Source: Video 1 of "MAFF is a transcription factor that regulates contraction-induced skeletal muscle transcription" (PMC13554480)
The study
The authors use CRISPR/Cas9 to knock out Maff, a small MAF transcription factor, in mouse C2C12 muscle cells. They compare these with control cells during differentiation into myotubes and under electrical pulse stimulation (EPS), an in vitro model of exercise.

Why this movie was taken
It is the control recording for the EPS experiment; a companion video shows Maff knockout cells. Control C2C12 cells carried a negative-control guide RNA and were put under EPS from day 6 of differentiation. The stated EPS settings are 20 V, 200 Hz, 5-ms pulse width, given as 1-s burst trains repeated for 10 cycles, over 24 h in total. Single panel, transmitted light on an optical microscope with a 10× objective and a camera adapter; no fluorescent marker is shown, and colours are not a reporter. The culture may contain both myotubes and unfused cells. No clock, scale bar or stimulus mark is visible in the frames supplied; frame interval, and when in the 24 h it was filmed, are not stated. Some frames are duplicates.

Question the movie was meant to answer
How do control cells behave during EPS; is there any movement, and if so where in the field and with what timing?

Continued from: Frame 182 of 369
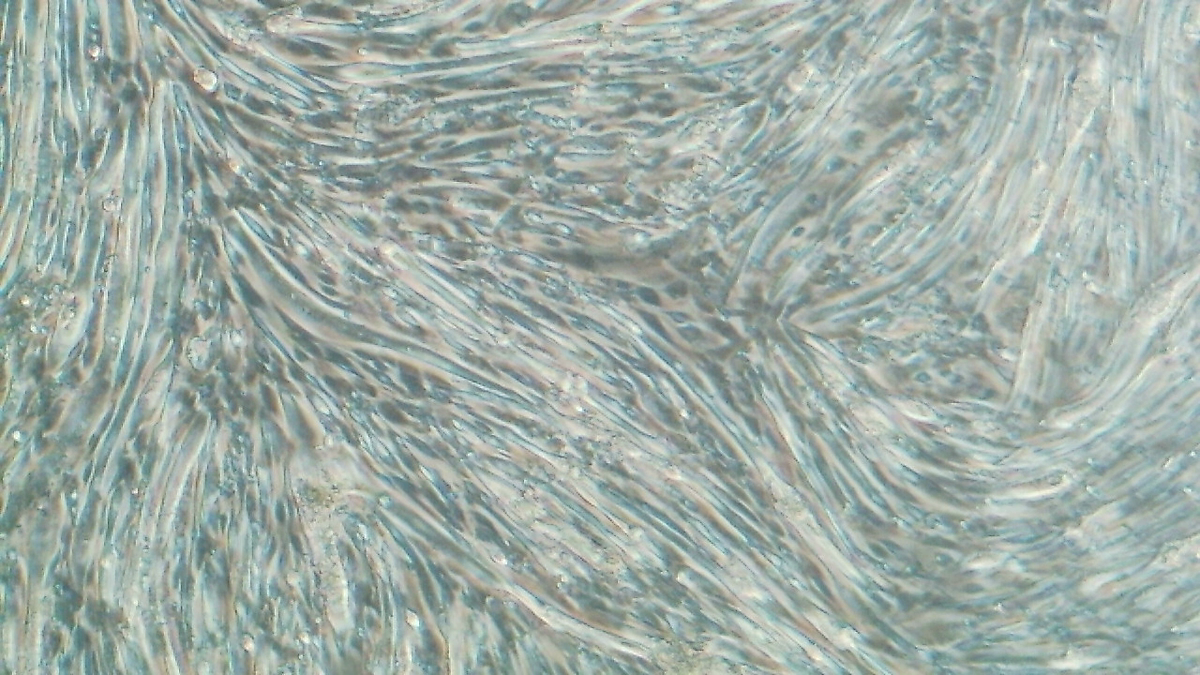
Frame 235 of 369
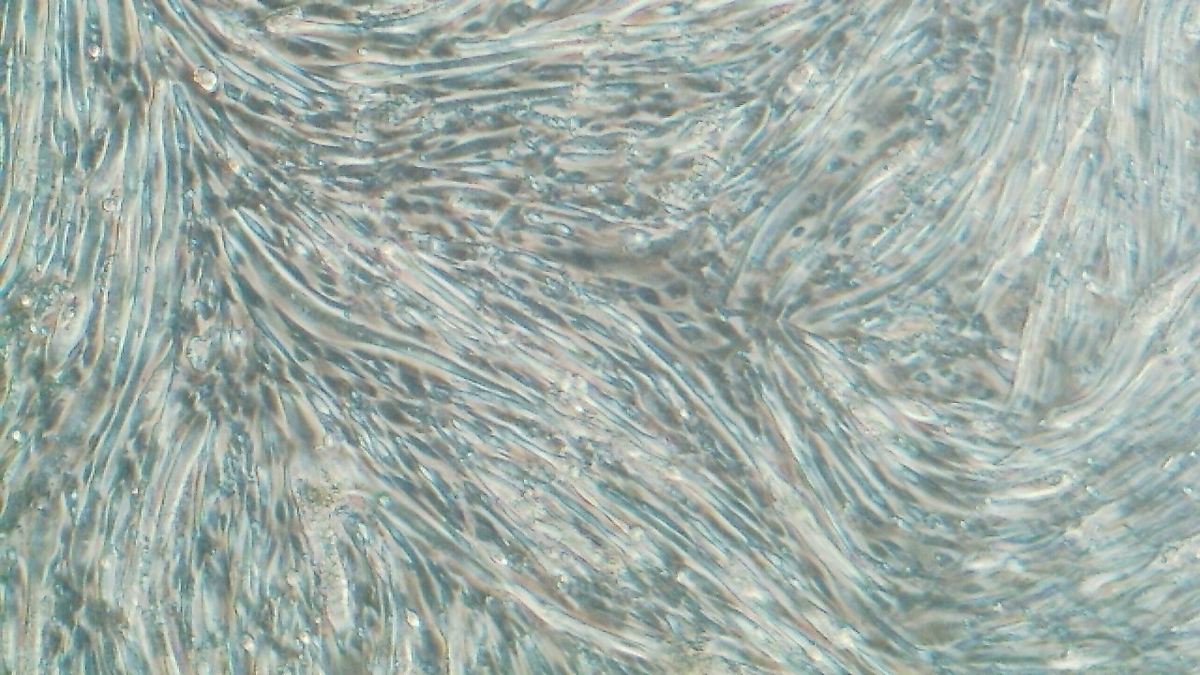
The control myotubes contract once fully and are starting again as this interval ends. At frame 192 the diagonal bundle and the bundles beyond the junction shorten along their axes, with the pale myotube below the granular clump still long. At frame 199 that myotube is strongly drawn up as the bundles hold or begin to ease, and by frame 205 nearly everything has returned. From frame 231 the bundles show a small new shift, about a third of a full one, before the pale myotube moves.

The onsets at about 192 and 231 again lie close to 40 frames apart. The partial shift at 231 probably shows myotubes caught early in their rise, because the image is refreshed only every six or so frames and lands on a slightly different phase of each beat. The granular cluster in the diagonal bundle barely moves while cells close by do, so force remains local to the contracting myotubes.

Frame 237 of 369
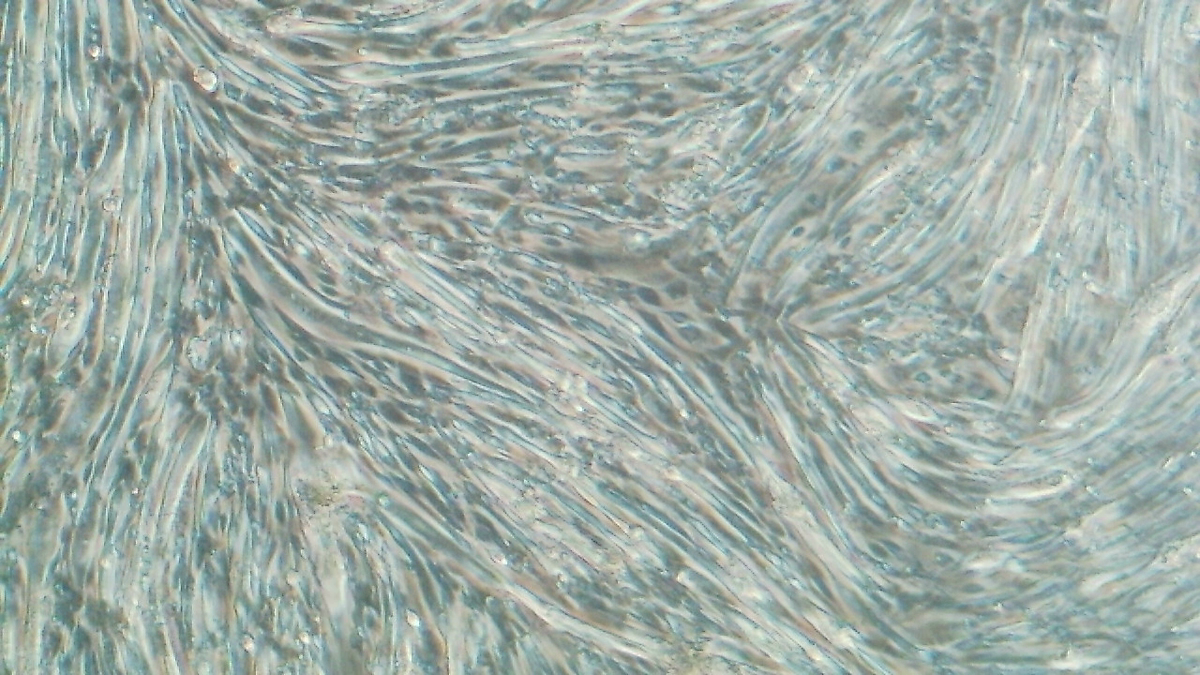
The control myotubes go from early to full contraction within these two frames. At frame 235 the bundles carry only a slight shift. At frame 237 the lower half of the diagonal bundle and the myotubes beyond the polygonal-cell junction have moved two to three times as far along their axes, and the pale myotube below the granular clump is drawn up by about a tenth of its visible length.

Its upper end beside the clump stays almost fixed while its lower end travels, so the cell truly shortens and is not carried along by its neighbours. That fits sarcomeres pulling against one firm attachment. The small rounded body beside the clump does not move at all, which shows how little of this force reaches adjacent structures. The surface of the pale myotube looks smoother in this state, probably because its granules slide and leave focus as the cell thickens.

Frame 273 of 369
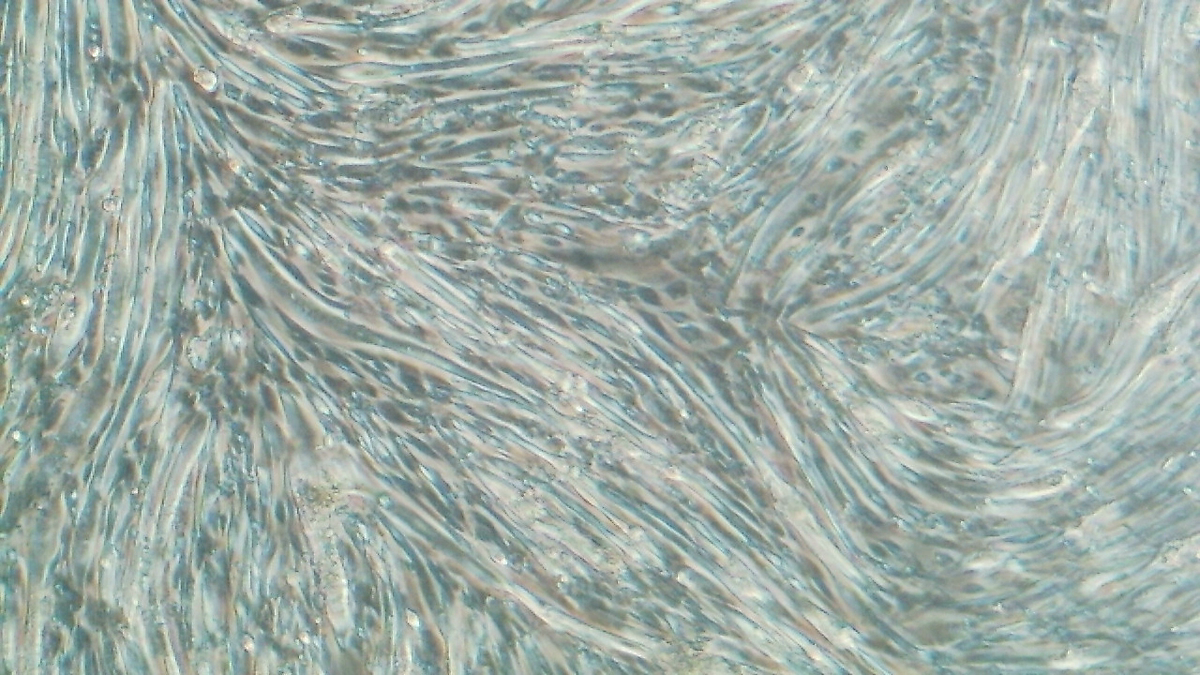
The control myotubes relax from their contraction and then rest. The diagonal bundle and the bundles beyond the junction have lost most of their shortening at frame 243, while the pale myotube below the granular clump is still partly drawn up and settles by about frame 250. From there to frame 273 no cell contracts.

The myotubes that have just relaxed lie in bundles of clearly different orientation: diagonal, nearly vertical, and slanting the opposite way beyond the junction. A field usually depolarises a long cell most readily when its axis lies along the field, so orientation alone does not decide who responds here, and the stimulus probably exceeds threshold over a range of angles. Their common timing without visible contact also makes cell-to-cell spread of excitation a less likely cause than a signal reaching them all. Differences in maturity remain the best guess for why many similar-looking neighbours stay still.

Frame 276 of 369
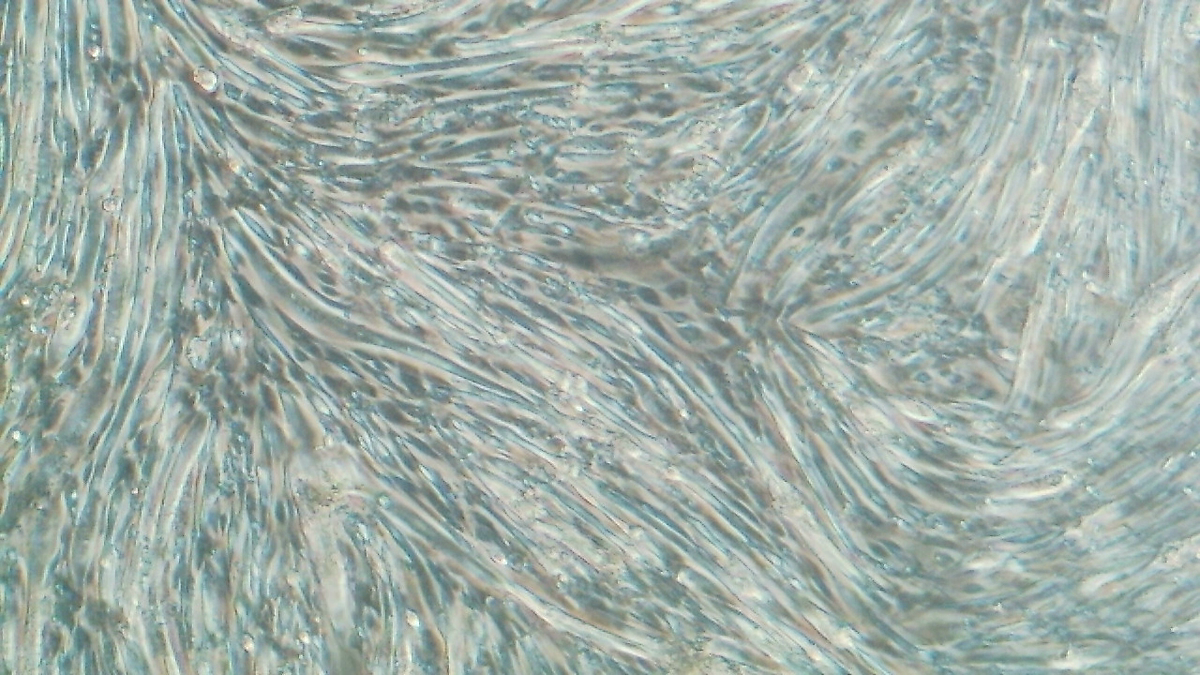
The control myotubes contract together again. Between frames 273 and 276 the middle and lower half of the diagonal bundle, the myotubes at the top of the vertical bundle and those beyond the polygonal-cell junction all shift along their axes. The pale myotube below the granular clump shortens toward the clump by about a tenth of its visible length. The clump itself, the rounded body and the junction cells stay in place, so this is active shortening of selected cells.

The change is complete within a single image update, about 0.1 s across these three frames at the guessed video rate. That is a plausible time for calcium release to start shortening a cell, but the true rise may have been spread over the preceding six frames that the camera did not show. The onset follows the previous full shortening by about 39 frames, which keeps the rhythm regular.

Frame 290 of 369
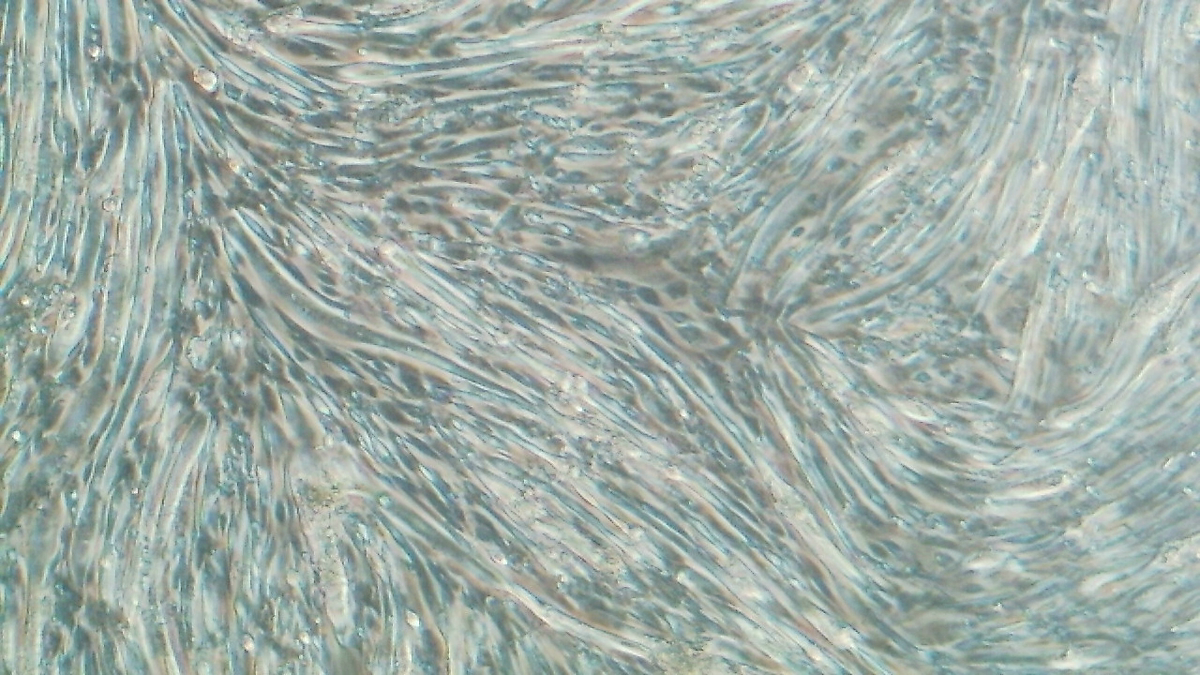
The control myotubes relax, the bundles first and the pale myotube below the granular clump last. At frame 282 cells of the diagonal bundle and beyond the junction keep about a fifth to a third of their shortening, while the pale myotube is still visibly drawn up. By frame 288 all are close to rest, with a small residue in the pale myotube.

The return takes two image updates, whereas the onset fitted into one. Relaxation slower than contraction is what muscle usually shows, because calcium must be pumped back by SERCA and cross-bridges must detach, whereas release through ryanodine receptors is rapid. At the guessed video rate the whole contraction lasts about 0.4 to 0.5 s. If each stimulus were a full 1-s burst at that rate, the myotubes would not be holding tension throughout it, which would fit a response mainly to the start of the burst. The true frame rate is needed to decide this.

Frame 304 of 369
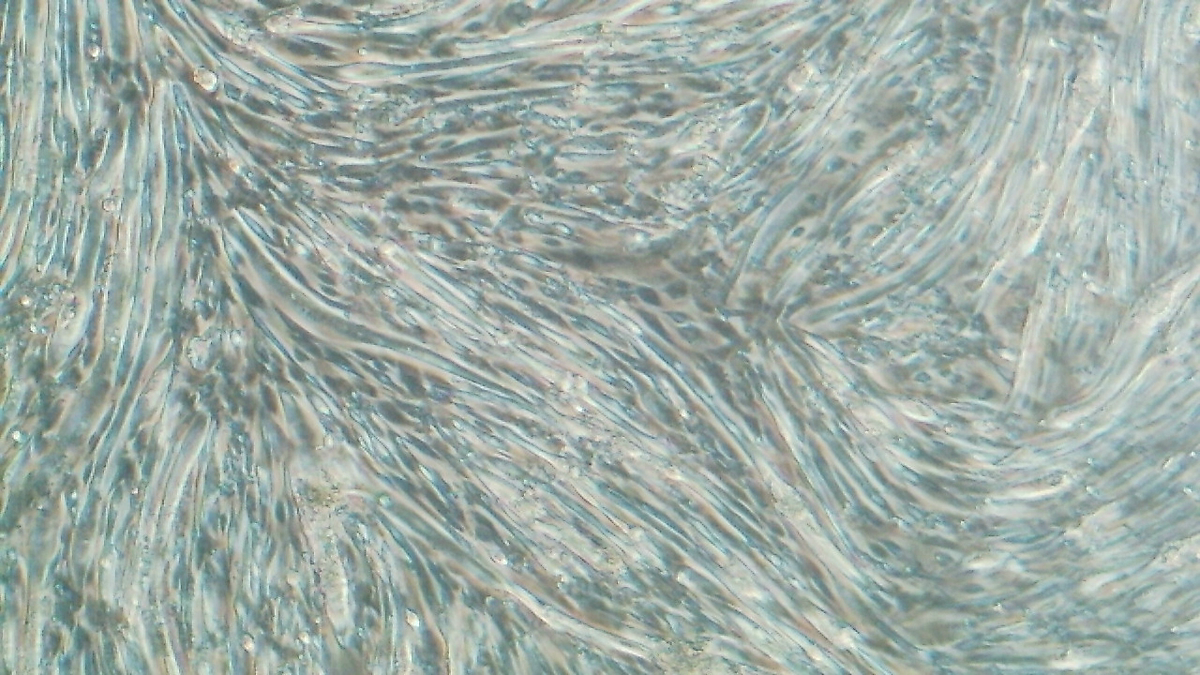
The control myotubes rest between beats, with no shortening or recoil in the curved cells, the vertical bundle, the diagonal bundle or the fan of cells where they diverge. The pale myotube below the granular clump remains extended after its slower relaxation. The rounded body within the fan and the granular cluster in the diagonal bundle hold their places.

Those bodies also stay still when the myotubes contract, so their stillness says more about how the sheet is anchored than about whether muscle is active. The resting phase again begins after about a third of a cycle spent shortened, and all the contracting myotubes enter it, so none is visibly held in contracture. Steady full relaxation of this kind suggests that calcium is being cleared between stimuli, although calcium itself is not reported here.

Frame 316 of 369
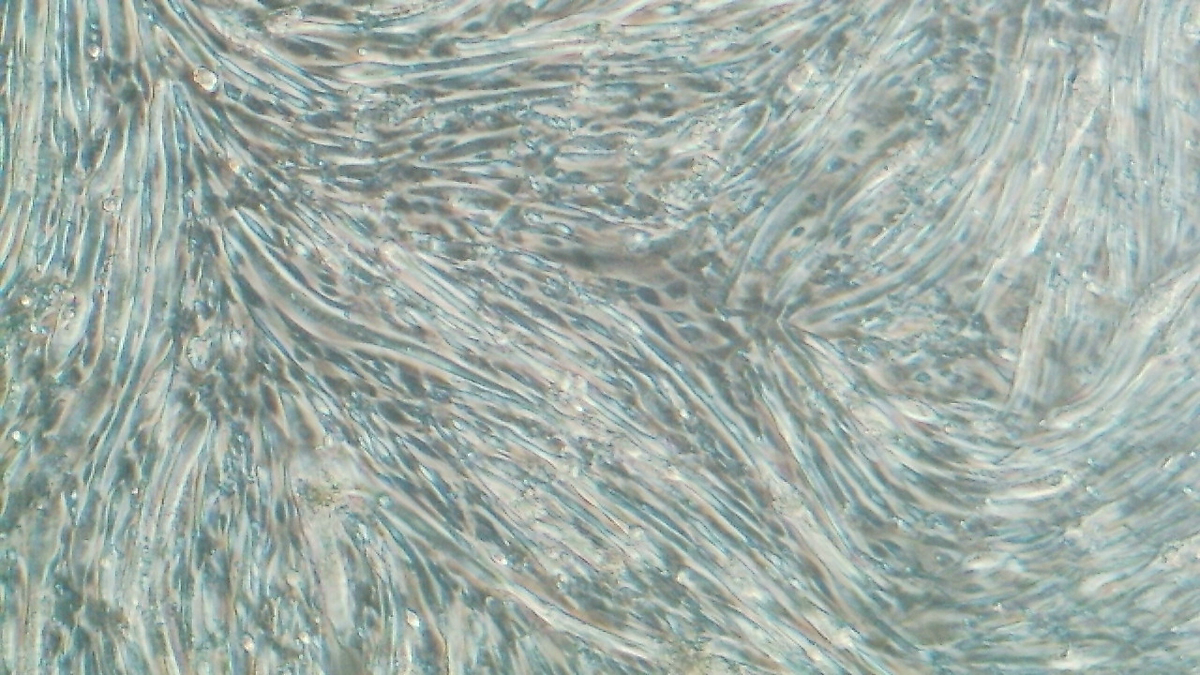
The control myotubes contract again near the end of this interval, in the bundles first. They rest until frame 313. At frame 314 the middle and lower half of the diagonal bundle, the cells at the top of the vertical bundle and the bundles beyond the polygonal-cell junction shift fully along their axes. The pale myotube below the granular clump has moved only slightly, with its surface starting to smooth.

This repeats the order seen at frames 154 and 192: many myotubes shorten together and the pale one follows. The onset comes about 38 frames after that at frame 276, close to the usual 40-frame spacing given the six-frame image updates. So regular a rhythm, shared by separated myotubes of different size and orientation, is most simply explained by pacing from the stimulator. In other C2C12 cultures under electrical pulses, most myotubes contracted in step with the pulses (PMC3534077). Spontaneous beating in a few cells would not be expected to keep so many in step.

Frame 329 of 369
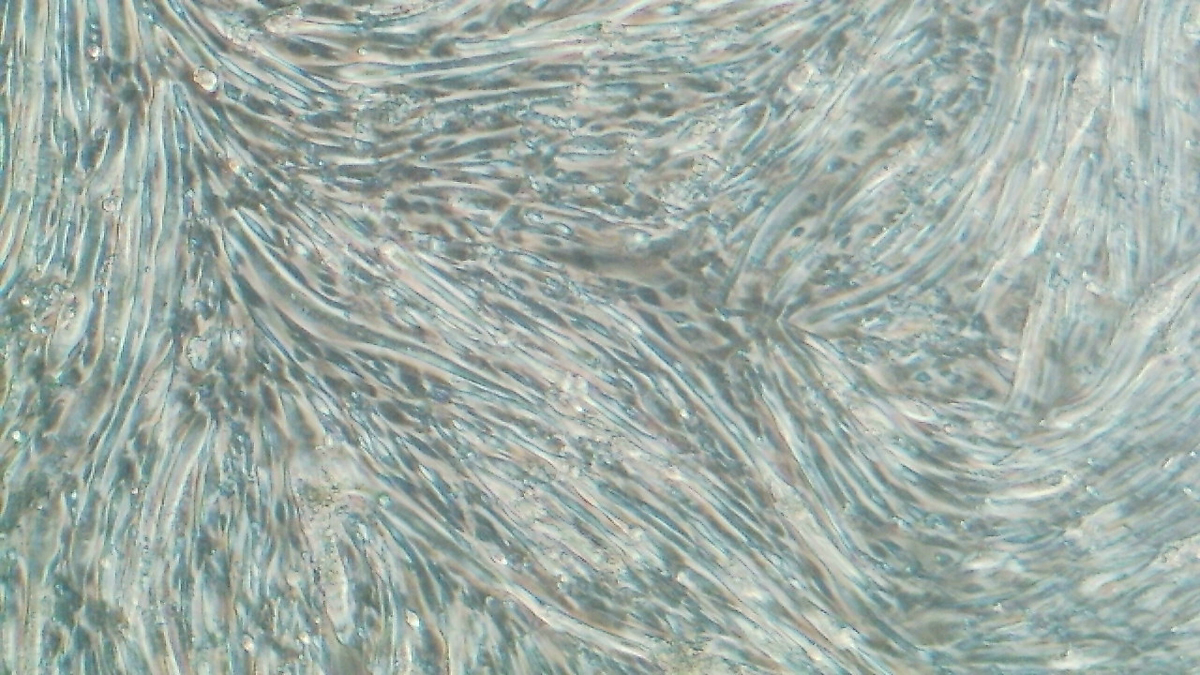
The pale myotube below the granular clump reaches full shortening as the bundles are already relaxing, and then the whole culture returns to rest. At frame 320 the diagonal bundle and the myotubes beyond the junction have lost roughly half or more of their displacement, while the pale myotube is drawn strongly toward the clump and stays there through frame 326. From frame 327 the bundles are at rest and the pale myotube nearly so.

The delay between the two groups matches the beat at frames 154 to 167, so it is a property of these cells rather than an accident of one beat. In the pale myotube, lower-gain calcium release, slower reuptake or a more compliant attachment could each delay peak shortening. Probably unfused cells at the junctions stay in place throughout. The slight sharpening of fine detail across the field is an imaging effect, distinct from the axial movement of the myotubes.

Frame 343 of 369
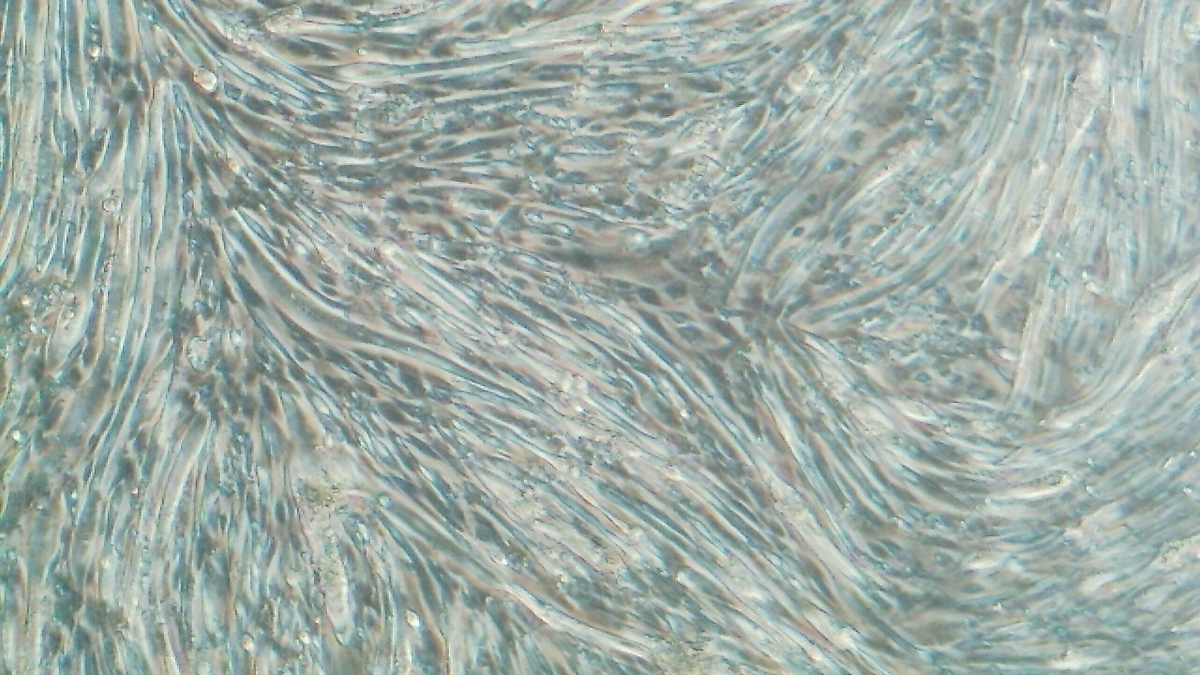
The control myotubes rest between beats. The central diagonal bundle keeps its place, the myotubes beyond the junction do not shift, and the pale myotube below the granular clump stays extended apart from a last slight lengthening early in the interval. With contractions beginning at about 40-frame spacing, the next would be due shortly after frame 350, so quiet here is expected.

The long cells also do not stay shortened, bleb or pull away from their neighbours. Calcium overload or membrane damage from harsh stimulation can produce such changes in muscle cells, so nothing visible suggests acute injury after repeated contractions. Full relaxation after each beat also argues against early fatigue of calcium reuptake in most of these myotubes, within the few seconds this clip probably covers.

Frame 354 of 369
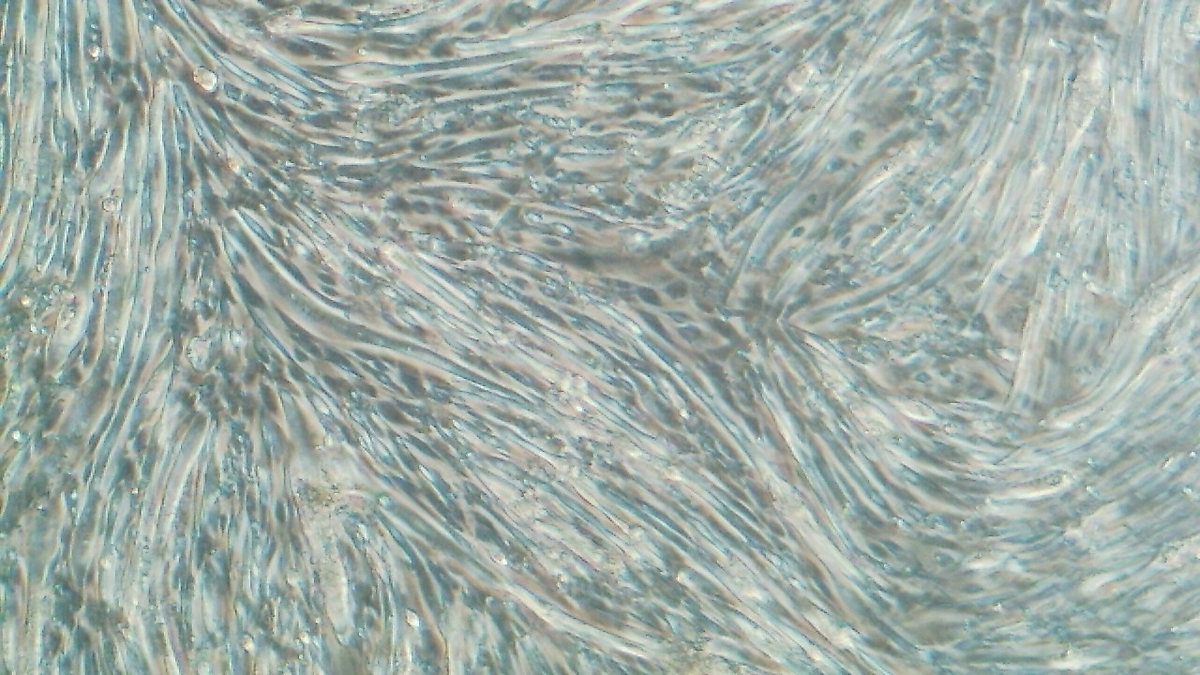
The control myotubes contract on schedule. They rest until frame 351, and at frame 352 the middle and lower half of the central diagonal bundle, the cells at the top of the vertical bundle and the myotubes beyond the polygonal-cell junction shift along their axes. The shifts are small, reaching about three quarters of those at frame 314, probably because the image update caught the rise before its peak. The pale myotube below the granular clump has not yet moved, as in the earlier beats that were sampled at this stage.

The polygonal, probably unfused cells at the adjoining junction hold their places, as would be expected of cells without sarcomeres. The onset comes about 38 to 40 frames after the one at 314. A rhythm that predicts the next beat in many separate myotubes supports pacing by the pulses, though the missing stimulus mark still leaves this an inference.

